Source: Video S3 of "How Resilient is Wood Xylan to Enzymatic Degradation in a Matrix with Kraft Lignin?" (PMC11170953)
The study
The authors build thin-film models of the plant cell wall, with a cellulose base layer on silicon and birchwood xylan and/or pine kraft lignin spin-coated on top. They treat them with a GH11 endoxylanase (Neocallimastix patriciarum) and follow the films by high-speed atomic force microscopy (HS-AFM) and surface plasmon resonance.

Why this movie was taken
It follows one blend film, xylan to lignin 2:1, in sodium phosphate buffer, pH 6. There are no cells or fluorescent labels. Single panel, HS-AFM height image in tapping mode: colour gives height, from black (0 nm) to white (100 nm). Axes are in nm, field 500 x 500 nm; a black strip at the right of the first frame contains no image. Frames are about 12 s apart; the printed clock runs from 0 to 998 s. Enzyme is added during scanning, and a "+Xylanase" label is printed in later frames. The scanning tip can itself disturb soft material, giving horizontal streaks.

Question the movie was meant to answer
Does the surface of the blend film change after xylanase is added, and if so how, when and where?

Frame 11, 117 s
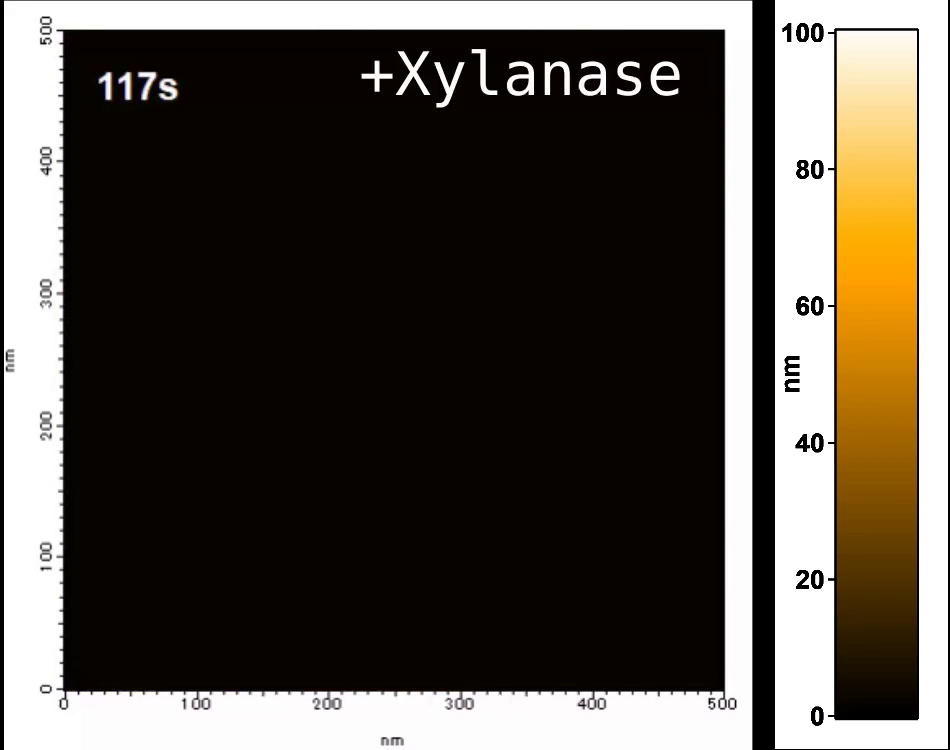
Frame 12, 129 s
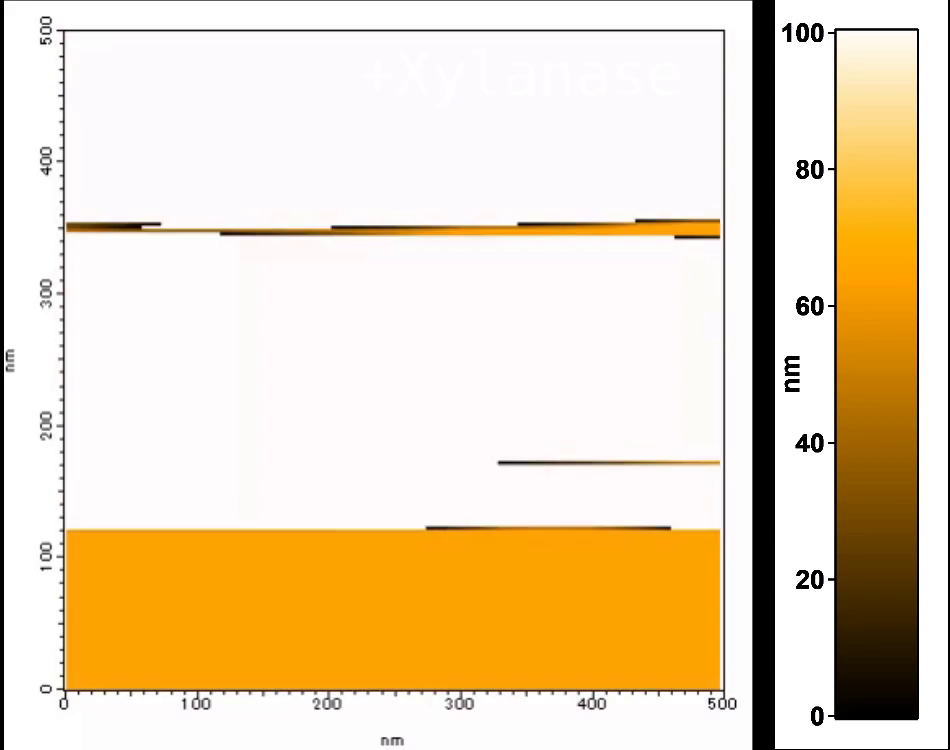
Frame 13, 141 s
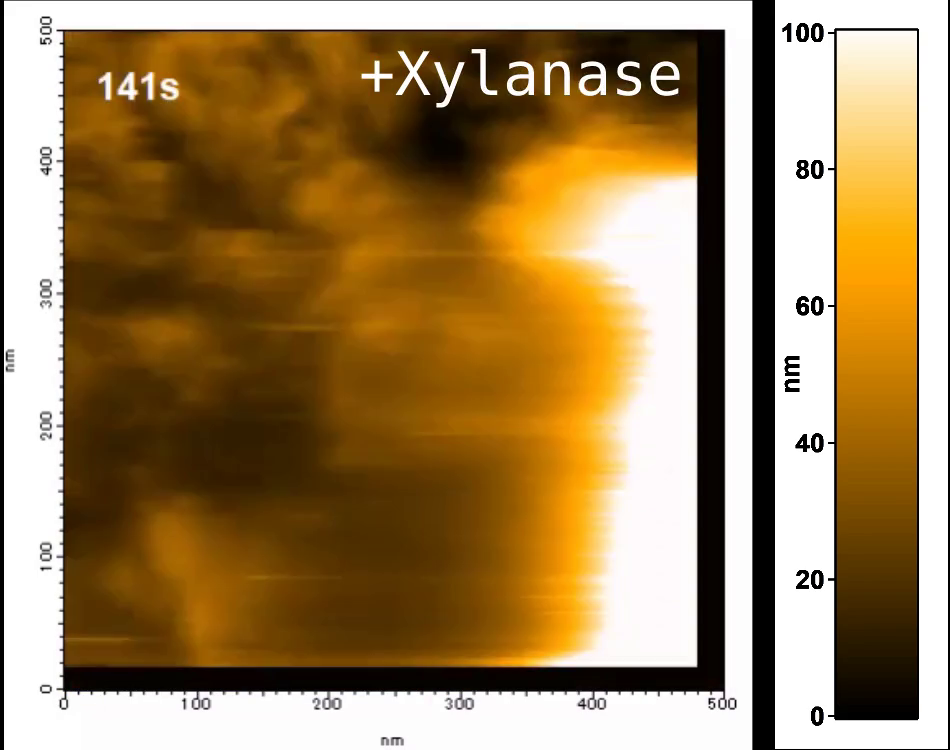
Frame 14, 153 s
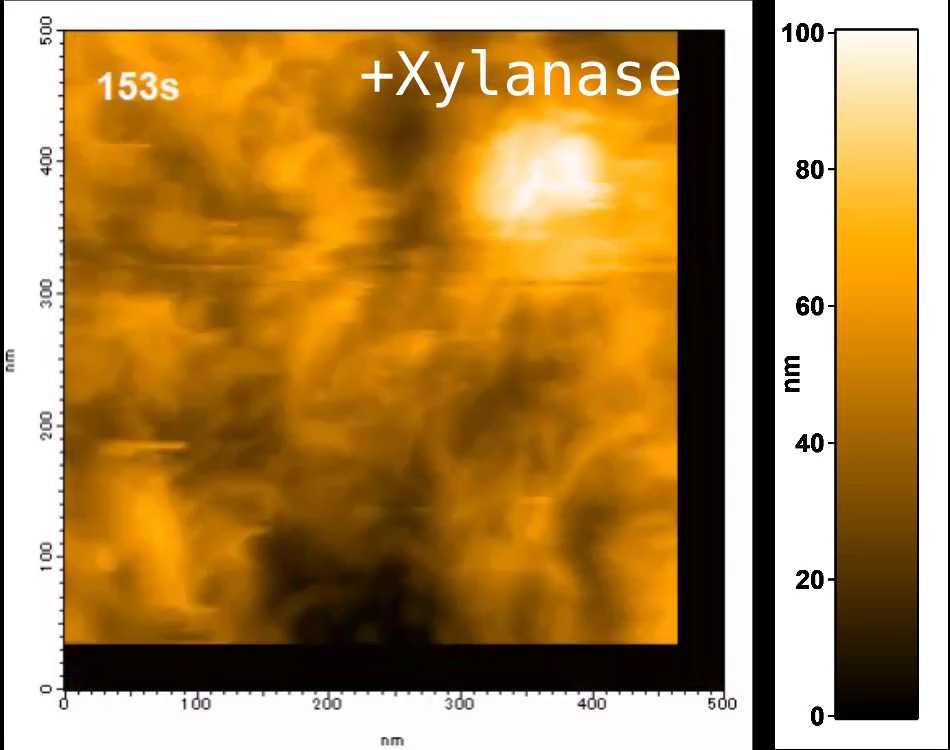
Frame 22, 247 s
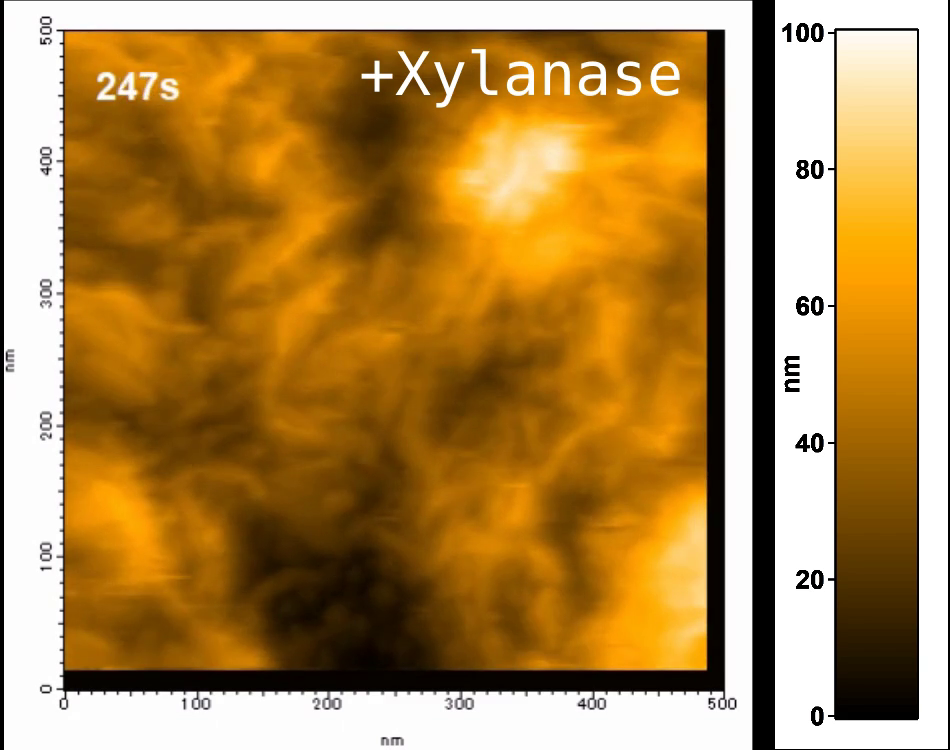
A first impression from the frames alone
Long quiet period, then collapse within a few minutes, as if a network loses connectivity. Seen: architecture holds from reliable post-label imaging at 153 s to about 376 s. One patch frays from 387 s, grains are evident at 552 s, and the ridged matrix between grains and aggregate becomes a hollow by 634 s. Ridge-to-hollow contrast falls only about a tenth before this. Known: an endo-acting enzyme cuts inside chains, so many cuts can precede release of soluble pieces. Inference: the blend may behave like a gel that keeps its shape until enough xylan links are cut. Slow enzyme adsorption, slow mixing after addition, or fatigue from repeated scanning could give a similar lag.

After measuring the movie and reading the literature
Staggered local thinning, not one sudden collapse
After a xylan-digesting enzyme is added, the film in this one movie keeps its surface pattern for several minutes while slowly thinning, and most of its patches then clear at different times over several minutes, with no single film-wide collapse; whether enzyme or scanning tip drives this is untested.

The reader saw a film that stays intact for minutes after xylanase and then collapses, and suggested a network that holds until enough links are cut. The tests that would decide the cause (inactive enzyme, never-scanned areas, force mapping, dose) cannot be run from these files. I could test the timing, in one movie and one field, after converting colour to height and aligning frames.

Part is there. Pattern correlation with the 246 s frame is 0.97-0.99 until 375 s and 0.93 at 516 s; relief falls about 14%. Most loss is late: of 200 tiles that lose at least 15 nm, about 90% reach half-loss after 505 s, and the median tile has lost 21% by then. The upper-left matrix drops from 25 to 5 nm between 587 and 634 s.

But the first phase is not quiet. Mean height falls 43.9 to 35.1 nm by 516 s. The rate relative to the pit rises 1.7-fold overall, about threefold at 551-657 s, then slows. There is no single collapse: half-loss times span 505-810 s, median local duration is about 235 s, and the summit goes only between 634 and 868 s. Neighbouring tiles clear at similar times. The fastest film-wide rate follows a field jump at 528-540 s, so changed scanning conditions may contribute.

A quiet lag with sharp film-wide collapse appears in 0 of 2 comparable blend movies. Both do keep their pattern for about 100-150 s after the label, and the 1:2 film thins faster later, so a short slow start may be common; the early height step in the 1:1 movie spans poor frames. The no-enzyme control drifts about 5% per 100 s, close to the early decline here (about 7%), so early thinning is not demonstrably enzymatic.

SPRS of the same blend shows immediate loss with the steepest initial slope. That argues against release being withheld, but leaves early cutting possible. SPRS used flow at 5 U/mL; the AFM droplet was unstirred at about 2.5 U/mL after dilution. The authors say tip removal could not be prevented after enzyme and the videos cannot give kinetics. Fig. 3d-f shows the same grainy end state.

My reading is patch-by-patch removal by enzyme plus tip, perhaps slowed by mixing. Seen: staggered, spatially grouped clearing. Untested: enzyme versus tip, and any threshold within a patch. The nearest opened paper is the source; what remains is descriptive patch timing, and searches found nothing closer.

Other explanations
1. Gel-like loss of connectivity at a threshold (reader). FOR: late half-loss in about 90% of 200 tiles; fast local drops; pattern kept while height falls; SPRS shows enzyme acts early on this blend, so cutting during the slow phase is plausible and the reader's own SPRS refutation is not met. AGAINST: no common collapse time in this field; substantial SPRS loss is immediate rather than withheld; no such lag and collapse in 2 of 2 other blends. Film-wide version about 5%; local version about 12%, untested.

2. Slow mixing or lower dose. FOR: 100 uL of 10 U/mL into 300 uL gives about 2.5 U/mL (my arithmetic), unstirred, against 5 U/mL under flow in SPRS. AGAINST: 1:1 responds within about 150 s, though its early step may be instrumental. About 35% as a contributor.

3. Change of scan conditions at 528-540 s. FOR: the fastest film-wide rate (551-657 s) and the grains follow directly; the jump is visible. AGAINST: the lower-left patch was failing from about 387 s; much loss starts 100-300 s later. About 40% as a contributor; settings are not in the file.

4. Scan fatigue without enzyme. FOR: before the label, correlation with an early frame falls to 0.75 (1:1, 918 s) and 0.83 (1:2, 428 s), and the control drifts. AGAINST: decay is faster and grains fully emerge only after the label. About 10% alone.

5. Display or levelling artefact. AGAINST: fixed colour bar, pit floor about 5-9 nm to 845 s, visible change of morphology. Under 5%.

Contributor percentages overlap.

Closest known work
Nearest paper opened, and the only one: PMC11170953 (the source). Same: this movie, xylan removal leaving lignin grains, tip-assisted removal acknowledged. Left as new: only the description of patch timing and of pattern being kept while height falls, from one movie that the authors warn is not kinetic. Seen only as abstract or opening, not opened: PMC10756687 (QCM of enzymatic degradation of polyester films; other polymer), PMC7640438 (in situ real-time AFM of plant cell-wall hydrolysis; other substrate), PMC8544516 (hydrogel collapse after bond cleavage; loose analogue). Five searches returned nothing closer; the mechanism literature was not checked in an opened paper.

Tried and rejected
First registrations kept black padding and faked low correlation (about 0.6) and a tilt at 528 s; proper masking gave 0.96. Six-by-six tile breakpoints and a film-wide hinge were unstable (best hinge about 830 s, not 530 s), so local half-times were used. The pre-label slope was uninformative. Clearing time correlates weakly with initial height (0.19), against a simple 'thin clears first' rule, so I dropped it; it correlates with x position (0.51) and not y (0.06).

